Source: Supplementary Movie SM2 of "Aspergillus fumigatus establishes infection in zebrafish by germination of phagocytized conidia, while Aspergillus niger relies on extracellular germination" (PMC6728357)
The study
The authors inject fungal spores (conidia) of Aspergillus niger or Aspergillus fumigatus into the hindbrain ventricle of zebrafish embryos at about 28-30 hours post fertilization, and use live imaging to compare how the two species interact with macrophages and neutrophils.

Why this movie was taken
It follows neutrophils in an embryo injected with A. niger, apparently the wild-type strain; the usual dose was 150 conidia. Neutrophils are green (mpx:GFP, inferred from the caption and methods). The fungus is red (the text says mCherry, the strain table dsRed). Both are overlaid on a grey brightfield image. Single panel, confocal time-lapse of a living, anaesthetised, agarose-embedded embryo, 20x objective. The printed clock is hours:minutes post infection, from 04:00 to about 18:46, roughly 2 min per frame. No scale bar is visible. White arrows are present in the last frame; the paper does not explain them.

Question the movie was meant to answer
How do neutrophils behave in relation to the fungus over this period, and does the fungus change in form, number or position?

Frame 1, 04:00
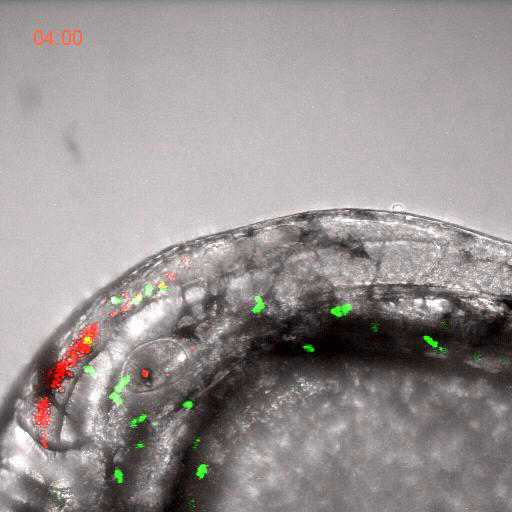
This is the innate immune system of a zebrafish embryo, about a day and a half old, facing a load of Aspergillus niger spores placed in the hindbrain ventricle, a fluid-filled brain cavity. Adaptive immunity has not yet developed, so defence depends on macrophages, which are unlabelled here, and on neutrophils reported by mpx:GFP. In other work, embryonic neutrophils patrol the head, yolk surface and trunk, and follow chemical signals from tissue damage, microbes or other leukocytes. Resting conidia are often poorly visible to them because surface layers mask the wall sugars; swelling and germination expose these, and hyphae can become too large to engulf. The movie tests whether neutrophils gather on the fungus, and whether it stays as spores, germinates, is moved or is cleared.

At four hours, the fungus is still a packed mass of small round conidia along the ventricle, with a few scattered further back along the dorsal head and no visible hyphae. Several neutrophils already lie beside those outlying spores, and neutrophil signal also overlaps the rear of the main mass, which could mean uptake or simply cells stacked in depth. Many others remain around the otic vesicle, over the yolk and along the ventral trunk, so recruitment appears partial. Injection injury may have drawn some of them.

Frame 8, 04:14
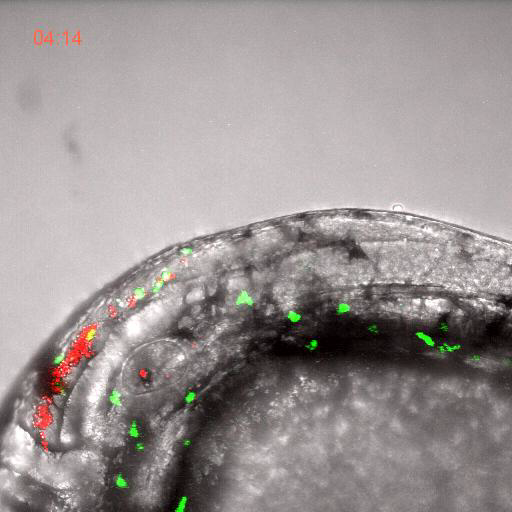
Neutrophils are crawling actively over the main conidial mass, reaching it from two sides. One already overlapped it at 04:00, and neutrophil signal then runs along its dorsal edge. The foremost cell on the outlying trail crawls headward onto the rear of the mass by 04:06. A cell that lay between the mass and the otic vesicle reaches the spores by 04:02, and one of the pair beside the vesicle follows by 04:08. By 04:14 neutrophil signal sits on the dorsal edge of the mass and within its outline. Identities are uncertain where cells cross.

Along the outlying spores, neutrophils repeatedly bunch, stretch and separate but remain there, suggesting local probing or attempted uptake, and another cell appears beside the rearmost spore. Small spore clumps shift slightly among them, perhaps pushed or carried; overlap alone cannot show engulfment. Near the trunk, two touching neutrophils separate and one crawls headward, changing shape as actin-driven migration would require, while others barely move. Recruitment thus looks selective, with no general stampede. The conidia show no hyphae and no obvious loss.

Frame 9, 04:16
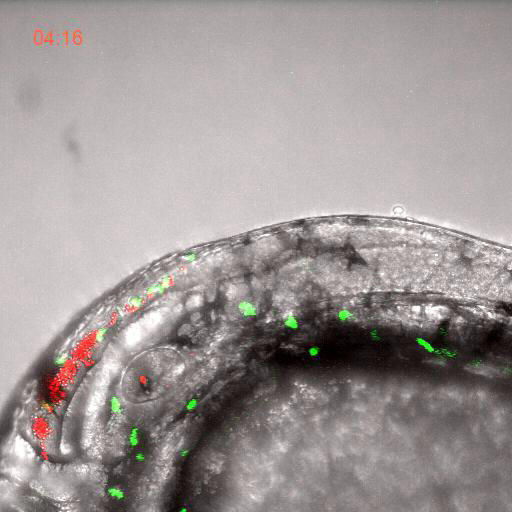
Neutrophil contact with the main conidial mass looks brief and mobile. The whole embryo sinks slightly in the field, so only movement relative to the tissue counts. The neutrophil that overlapped the rear of the mass at 04:14 now appears at its margin, toward the outlying spores, with little conidial signal overlapping it. It was therefore probably crawling over or beside the spores, and the earlier overlap is weak evidence for uptake. Another signal, last seen deeper in the mass, may have moved forward into a thinner zone between spore clusters, though its identity is uncertain. The cell on the dorsal edge stays put.

Neutrophils still line the outlying spores. Over the yolk and trunk, cells mostly reshape in place: one draws in its extensions and rounds up, another changes from triangular to elongated. This fits local probing by actin-driven protrusion, without a collective advance on the fungus. The conidia show no hyphae or convincing loss.

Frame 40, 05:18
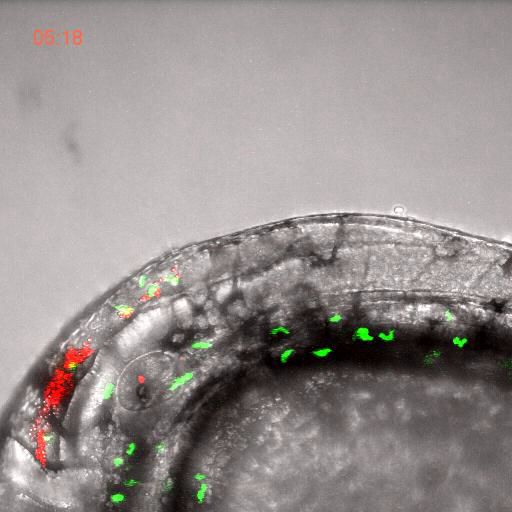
Neutrophils keep surveying the fungus in small numbers while reserves move headward along the trunk-yolk border. On the main conidial mass, one or two neutrophils overlap at a time: first the middle, then the front clump, then mainly the rear, with another beside the front by 05:18. This suggests successive visits by searching cells, though they could be different individuals.

Two neutrophils converge just behind the otic vesicle by about 04:58 and then largely linger there. One crawls in from the trunk side; the other comes from the yolk edge and rounds the ventral side of the vesicle. Several more gather along the dorsal yolk. Converging from different directions could mean a weak local attractant, although chance meetings during patrol could look similar.

The outlying neutrophils stay. The sparse spore trail joining their site to the main mass breaks by about 04:48, while the outlying spores become clumped among neutrophils, with strong overlap at the nearest one. Neutrophils or unlabelled macrophages may have gathered or engulfed spores; ventricular reshaping could also have moved them, as the main mass itself changes outline. No hyphae are visible, and most conidia persist.

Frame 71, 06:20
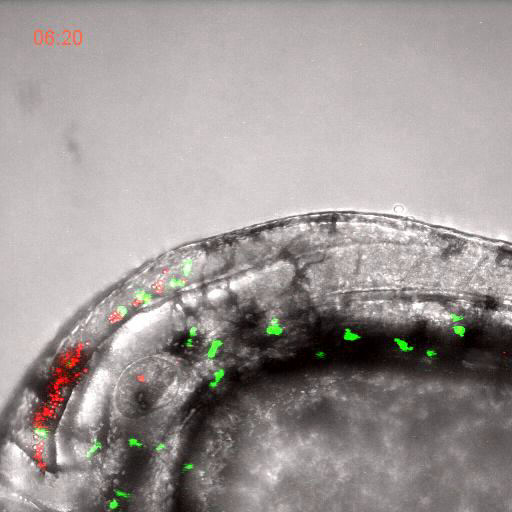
Neutrophils keep visiting the fungus without building up on it. Their signal moves among the rear, middle and front of the main conidial mass, and a cell remains at or near the front clump in most views from 05:38, suggesting a longer stay there if it is one individual. The mass looks looser and grainier by 06:20, with conidia still resolvable. Leukocyte probing or ventricular reshaping could have loosened it, though a focal shift could contribute. No hyphae are evident.

The outlying conidia now form several roughly cell-sized clumps, with neutrophils mostly beside them. The strong overlap at the nearest clump at 05:18 did not last, weakening the case for neutrophil uptake there. Unlabelled macrophages probably hold some of these spores, but this movie cannot show them.

Along the trunk-yolk border, two neutrophils meet around 06:10, then appear on opposite sides of the contact site, one headward and one tailward. Others linger behind the otic vesicle. This favours local patrolling over a strong, embryo-wide attractant.

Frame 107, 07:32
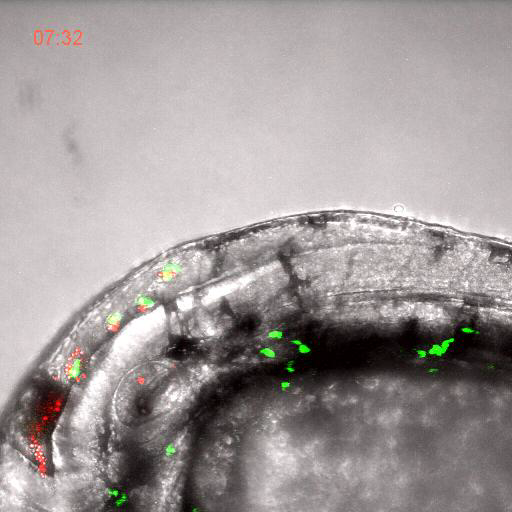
Neutrophils are now pairing with discrete conidial clusters as the main spore mass comes apart. Its rear end thins and separates from about 06:40, a neutrophil skirts its edge from about 06:52, one or two sit on it by about 07:18, and by 07:32 one lies within a rounded cluster of conidia. The break begins before a neutrophil clearly settles there, so neutrophils need not have caused it. Unlabelled macrophages gathering spores, or ventricular reshaping, are plausible.

The outlying spores have condensed into three roughly cell-sized clumps, each with a neutrophil touching or overlapping it, although the overlap fluctuates. Neutrophils could be engulfing spores or probing spore-laden macrophages.

Around 06:32-06:44, neutrophils cross the otic vesicle region toward the hindbrain, but soon few remain there; some may have joined the fungus, others left the imaged depth. Trunk-yolk neutrophils stay grouped, so recruitment remains limited; from about 06:48 one of them shows a compact patch of fungal signal over dark tissue, as ingested spores would. The central conidia dim beneath darker tissue, so lost signal need not mean killing. No hyphae are evident.

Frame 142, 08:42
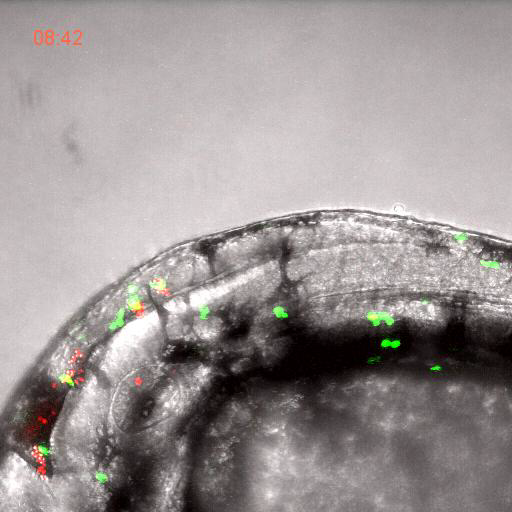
Neutrophils now concentrate around the outlying spores, while those spores are still being gathered. The clump nearest the main mass shifts tailward and appears to join the middle one by about 08:08, with strong neutrophil overlap, leaving two clumps where there were three. A neutrophil has probably carried or pushed it, though a spore-laden, unlabelled macrophage could move the same way. By 08:42 several neutrophils surround the two clumps.

At the main mass, the neutrophil inside the detached rear cluster is gone by 07:44 but the conidia stay put, so that overlap was not lasting uptake. Visits lapse around 08:08-08:18, then resume at the rear and front clusters. A small spore clump at the otic vesicle attracts no neutrophil, so detection is patchy.

The group behind the otic vesicle thins as cells disperse, while others appear along the dorsal head and later the dorsal trunk, which favours patrolling over uniform chemotaxis. From about 07:56 one trunk-yolk neutrophil carries a compact patch of fungal signal as it shifts headward along the border. Most neutrophils over equally bright tissue lack it, so the tissue does not explain it; the cell has probably taken up spores. No hyphae are evident.

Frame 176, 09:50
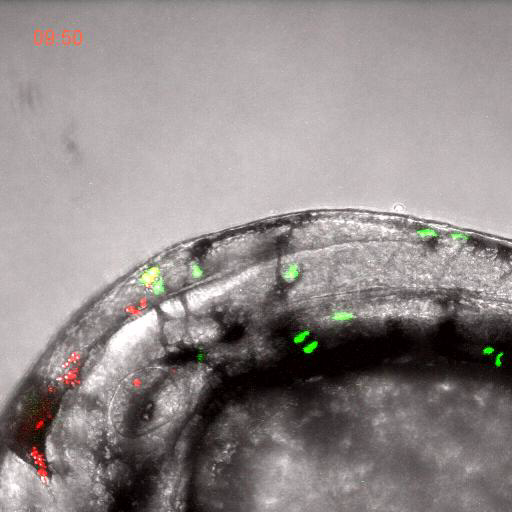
At the outlying spores, a neutrophil now stays with one fungal clump while the wider gathering disperses. From about 08:54, neutrophil signal overlaps the tailward clump in successive views and is still there at 09:50, with more neutrophil signal beside it. Overlap lasting nearly an hour makes uptake more plausible than the earlier, fluctuating contacts did, but a neutrophil pressed against a spore-laden, unlabelled macrophage could look the same. The neighbouring clump, strongly overlapped at 08:42, is left bare by 09:50, so that contact did not last.

At the main mass, neutrophils visit the front, middle and rear through about 09:38, then none is clearly there at 09:50. Conidia persist in both end clusters without evident hyphae, so the visits bring neither visible clearance nor accumulation.

Trunk-yolk neutrophils repeatedly regroup, still patrolling. At least one still contains a compact patch of fungal signal, and shows it over dark tissue as well as bright around 09:38-09:46. Probably a few neutrophils carry small spore loads away from the injection site, although meetings between cells make it uncertain whether this is always the same one.

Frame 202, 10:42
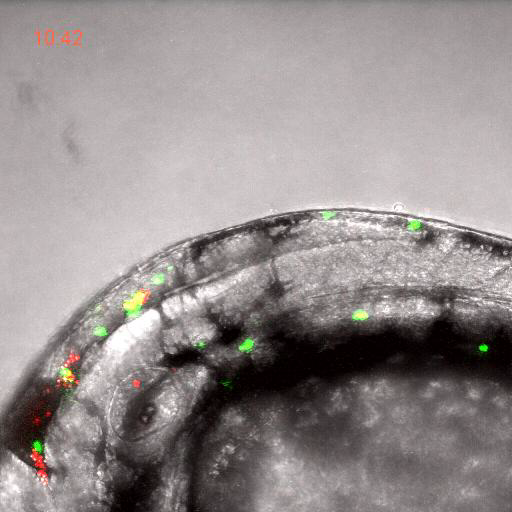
Neutrophils, or spore-laden cells pressed against them, are still consolidating the outlying fungus. The tailward clump, with neutrophil signal over it since about 08:54, shifts headward from 09:58 and joins the bare neighbouring clump by about 10:16. The fused clump then stays heavily overlapped to 10:42. Fungus and neutrophil signal moving together strengthens the case for neutrophil uptake and carriage, but an unlabelled macrophage travelling with attached neutrophils still fits.

Visits to the main mass resume: a neutrophil reaches the rear cluster around 10:08-10:16, and signal overlaps that cluster through 10:42, when another cell touches the front cluster. Conidia persist at both ends without evident hyphae.

One trunk-yolk neutrophil crawls headward toward the otic vesicle. At 10:24, a row of neutrophil spots along the yolk border is gone by the next view; probably one or a few cells swept along by blood flow and captured repeatedly during scanning, rather than a recruitment wave.

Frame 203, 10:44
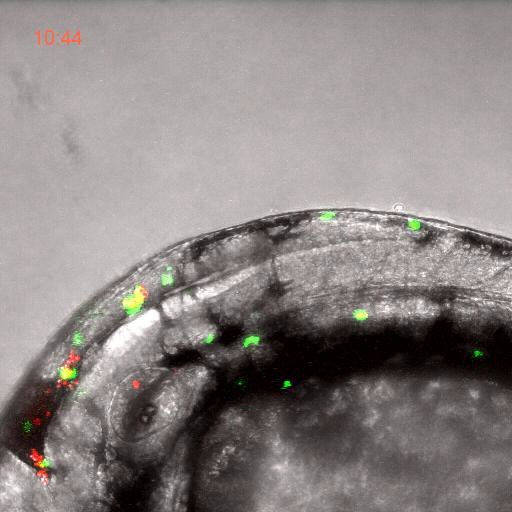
Neutrophils are crawling between and along the fungal clusters, consistent with local search rather than build-up. The neutrophil headward of the fused outlying clump has probably moved almost two cell widths toward the rear cluster of the main mass, a plausible crawling speed for two minutes. It looks dimmer, perhaps deeper, and has not clearly reached the spores. Another neutrophil still overlaps that cluster, now as a compact, rounded signal at its centre. This could be a cell rounding over spores or starting uptake, but similar overlap here has been lost before.

At the front cluster, neutrophil signal shifts from the dorsal tip to the side while the conidia stay put, suggesting a cell crawling along them; a faint second signal nearby leaves identity uncertain. The fused clump remains heavily overlapped, while the neutrophil just tailward of it edges away. Neutrophils behind the otic vesicle mainly reshape. No hyphae or clearance are evident.

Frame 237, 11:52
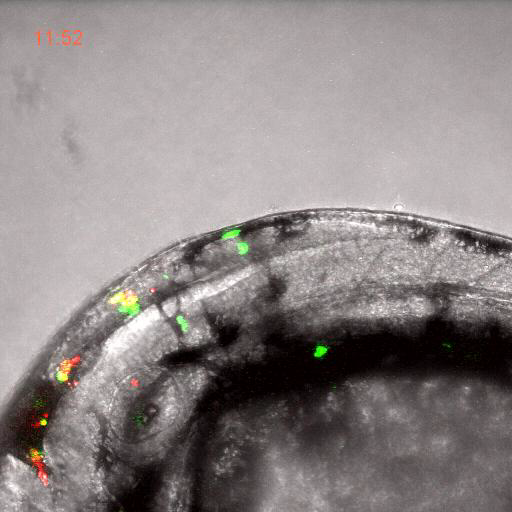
Neutrophils, or spore-laden macrophages touching them, are still moving the outlying fungus. The fused clump shifts headward by about a cell width while keeping neutrophil signal over or against it, and by 11:30 a tiny spore fragment lies behind it. Such shared displacement favours carriage, though not specifically neutrophil uptake.

At the main mass, a neutrophil signal shifts around the rear cluster, ending at its headward edge, which looks more like probing than engulfment. A small round spot of overlap appears among the central conidia at about 11:06-11:10 and persists; it is smaller than a neutrophil body, so it may be a cell part or fragment. The front cluster looks slightly more streaked, but no hypha is resolvable.

Behind the outlying fungus, two neutrophils meet by 11:52 from opposite directions: one crawls tailward from beside the fungus after about 11:22, the other headward along the dorsal edge of the trunk. Patrol explains this better than a shared cue. The trunk-yolk neutrophil suspected of carrying spores rests in place until about 10:50, then crawls headward over dark tissue. Its fungal patch weakens there but shows again at 11:46, so carriage remains plausible.

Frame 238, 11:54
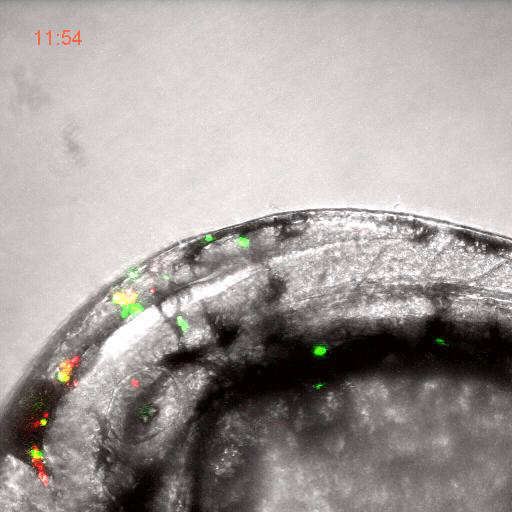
One of the two dorsal neutrophils behind the outlying fungus breaks away headward while its partner stays. The elongated cell probably advances about two cell widths in two minutes, a normal pace for actin-driven crawling, and now appears smaller and more compact, perhaps partly out of the imaged depth. The partner only reshapes and shifts slightly toward the dorsal surface. Their divergence suggests individual search, although the leader's path would also fit a cue from the fungus.

At the fused outlying clump, the neutrophil on its deep side extends irregular lobes while heavy overlap persists. A fainter neutrophil signal appears on its dorsal side, perhaps an arrival from another depth or a cell separating from the clump. The clump itself barely moves, so its earlier headward transport has paused.

Neutrophil overlap at the front cluster becomes more compact, whereas the rear cluster and the small central overlap hold steady. The fungus shows no resolvable hyphae or loss.

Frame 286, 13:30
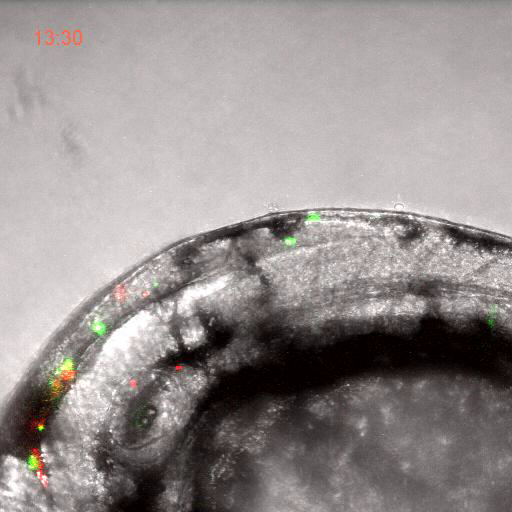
Neutrophils disengage from the fused outlying clump, leaving fungus behind. They still overlap it at 12:10, two lie just tailward by 12:26, and one presses on its headward, deep edge at 12:42. From about 12:58 it is mostly bare, with brief contacts at 13:10 and 13:24-13:26. The long overlap was therefore not stable retention of the whole clump by neutrophils. Its signal is dimmer and more diffuse; depth or killing could explain this, but neutrophils probably took some spores. Several crawl between it and the rear cluster of the main mass, and at 13:06 one holds a compact fungal patch inside its outline, then merges with that cluster by 13:08. Unlabelled macrophages may hold the rest.

The trunk-yolk neutrophil with fungal signal leaves the border and crawls about nine cell widths headward and dorsally between 12:04 and 12:34, keeping its patch, as an internal load would.

Neutrophil signal persists at the tailward end of the rear cluster and against the front cluster. Others thin out, two lying along the dorsal trunk by 13:30. A fungal spot brightens gradually beside the otic vesicle from about 13:04, probably rising into the imaged depth. No hyphae are resolvable.

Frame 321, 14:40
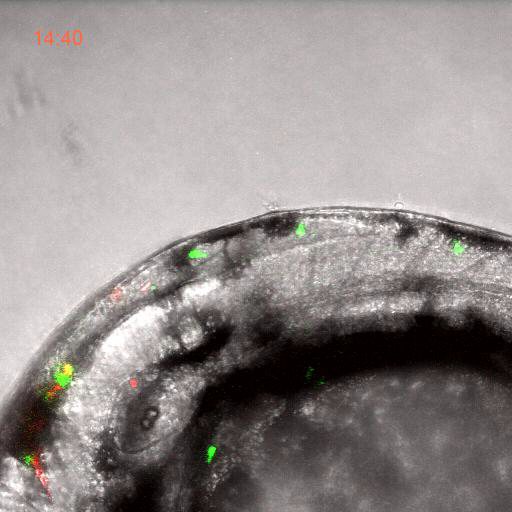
A neutrophil now gives one of the movie's better hints of uptake. It arrives on the fungal spot at the tailward, dorsal edge of the otic vesicle between 13:40 and 13:42. Until 13:56 the fungal signal lies inside the neutrophil's outline as the cell changes shape, and at 13:58 both are gone together. It probably engulfed and carried off the spores, although both signals could have left the imaged depth. The other spot beside the vesicle stays put, unvisited.

At the main mass, neutrophil signal spreads through the rear cluster, ending as a bright cell body with a small overlapping patch. Less separate fungal signal remains there, consistent with uptake or masking. The small central overlap has disappeared. The front cluster is germinating: a thin filament emerges from its tapered end by 14:40 and points away from the spores while the tissue holds still, as an early hypha would. A neutrophil sits beside its base, not along it.

The neutrophil between the two fungal sites crawls tailward past the outlying remnants by 14:04 without stopping, then turns partly back by 14:40: patrol rather than strong attraction. Other neutrophils come and go over the yolk.

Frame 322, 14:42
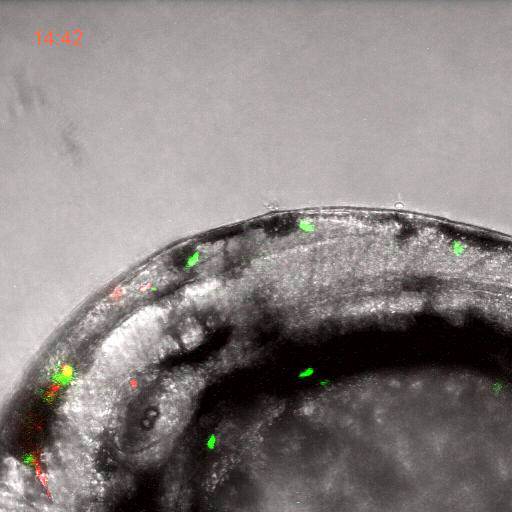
Neutrophils keep patrolling individually, while the one on the rear cluster of the main mass holds its position. Its small patch of fungal overlap stays with the cell body and looks slightly more compact, as engulfed or tightly gripped conidia would, though two minutes of stability cannot separate uptake from stacking in depth.

The neutrophil that had crawled past the outlying remnants, now behind them, swings its long axis from along the dorsal head to obliquely inward and shifts slightly headward, continuing the partial turn back toward them. That reorientation fits actin-driven repolarization, perhaps to a local cue, but its neighbour further back edges the opposite way.

At the trunk-yolk border, a barely visible neutrophil becomes bright and elongated in almost the same place. It probably moved into the imaged depth; promoter activation would be far too slow. Another, behind the otic vesicle, crawls about a cell length dorsally. At the front cluster the new filament and the neutrophil beside its base are unchanged, as expected, since hyphal growth over two minutes would be too small to measure.

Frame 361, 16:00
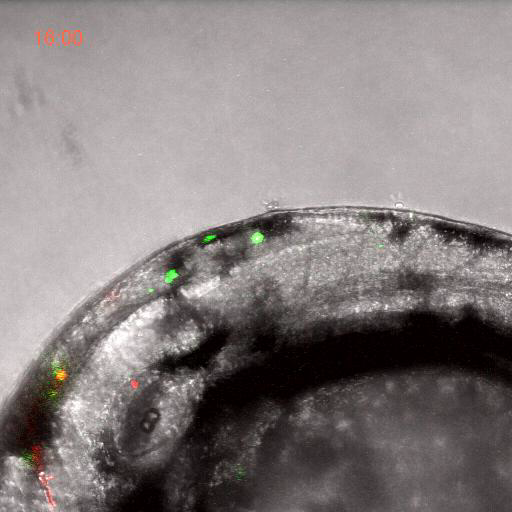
The fungus at the front of the main mass is germinating and invading tissue ahead of it. Its filament keeps lengthening, so that the tip has advanced about two neutrophil widths since 14:26, and a side projection appears near its base from about 15:18 and is distinct by 16:00. Steady growth with a branch, in tissue that does not shift, fits a hypha much better than conidia lined up along a fold. No neutrophil builds up there; only weak signal persists beside its base.

At the rear cluster, the bright neutrophil body fades by 15:08, leaving a compact overlap that holds its place. Neutrophil signal there weakens relative to fungus by 15:48. The neutrophil may be withdrawing, dying or sinking out of depth, so stable uptake is not established.

The outlying remnants dim and draw together: the tailward one approaches the headward one and joins it by about 15:34. A neutrophil crawls along them at 14:46-14:54 without staying, so an unlabelled macrophage is the likelier mover. The otic vesicle spot stays unvisited.

By 16:00 three neutrophils lie behind the remnants. Two came headward along the dorsal edge of the trunk; the nearest climbed from deeper tissue after 15:52. This may be renewed recruitment or patrol.

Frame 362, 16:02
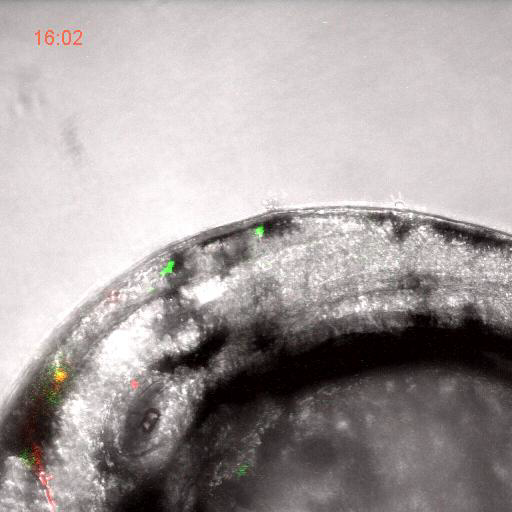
Neutrophils behind the outlying remnants keep crawling as individuals. The nearest extends lobes and shifts slightly toward the dorsal surface and the head, as protrusion-driven crawling would produce, but it does not reach the fungus. The one furthest back becomes smaller and edges dorsally, while the middle one disappears. It most likely crawled out of the imaged depth; the field brightens at the same moment, but the tissue neither moves nor loses its structure, so that change need not explain the loss, and nothing here shows death. The group of three at 16:00 therefore gives little support for sustained recruitment.

The branched hypha at the front of the main mass persists without measurable growth, as expected over two minutes. No neutrophil gathers along it. The compact overlap at the rear cluster holds, and the otic vesicle spot remains unvisited, so neither fungal clearance nor a stronger neutrophil response is evident.

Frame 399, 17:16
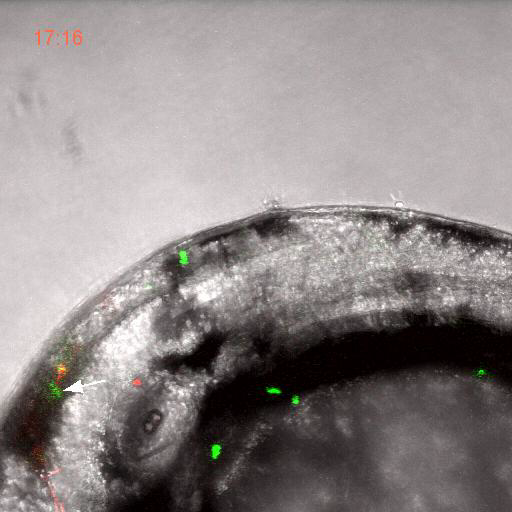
The rear cluster of the main mass is now germinating too, and a neutrophil meets the growing filament. A short fungal streak projects headward from the compact overlap by about 16:28 and becomes a thin, straight filament about a cell width long by 17:10, as a young hypha would. Neutrophil signal gathers into a brighter body at its far end from 16:58. By 17:16, when the authors' arrow points to it, this cell is dimmer and ragged but still at the filament's end. The site suggests contact with a hyphal tip. The ragged signal could be a spreading cell, one leaving the imaged depth or a dying one.

The front hypha grows out of the imaged field by about 16:40, and its side branch lengthens slightly. Neutrophil signal at its base has faded, so no attack on it is visible.

One dorsal trunk neutrophil crawls headward from about 16:14, slowing before it reaches the outlying remnants, while its neighbour disappears. Over the yolk, neutrophils appear and vanish between views, with four present at 17:16, which suggests patrol or passage with the blood rather than a recruitment wave. The otic vesicle spot remains unvisited.

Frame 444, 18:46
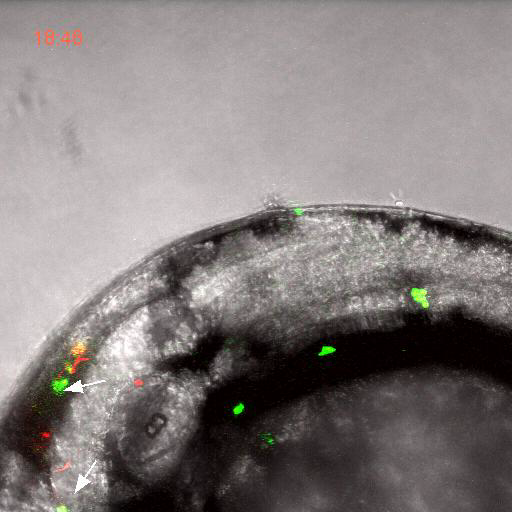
The fungus keeps growing as hyphae despite neutrophils in contact with it. The first rear filament still ends at the arrowed neutrophil, which becomes brighter and compact, so its ragged look at 17:16 probably did not mean departure or death, unless another cell replaced it. A second filament projects from the same cluster on the side toward the otic vesicle by 18:04-18:16 and is longer and branched by 18:46, a plausible pace, though a hypha rising into focus could contribute. Neutrophil signal overlaps the bend between the two, but no cell encloses them.

From 17:42 a second arrow marks a neutrophil at the far end of the front hypha; at 18:30 it stretches back along the filament. The main filament thins and fades while its side branch persists; neutrophil damage or depth could explain this.

Another neutrophil shows faintly headward of the rear one at 18:10-18:18, then is lost. From 17:58 one over the yolk and trunk carries an off-centre fungal patch that equally bright neutrophils nearby lack, probably ingested spores or fragments. No neutrophils mass on the hyphae. The otic vesicle spot stays round and unvisited. Limited, local contact has not visibly cleared the fungus.

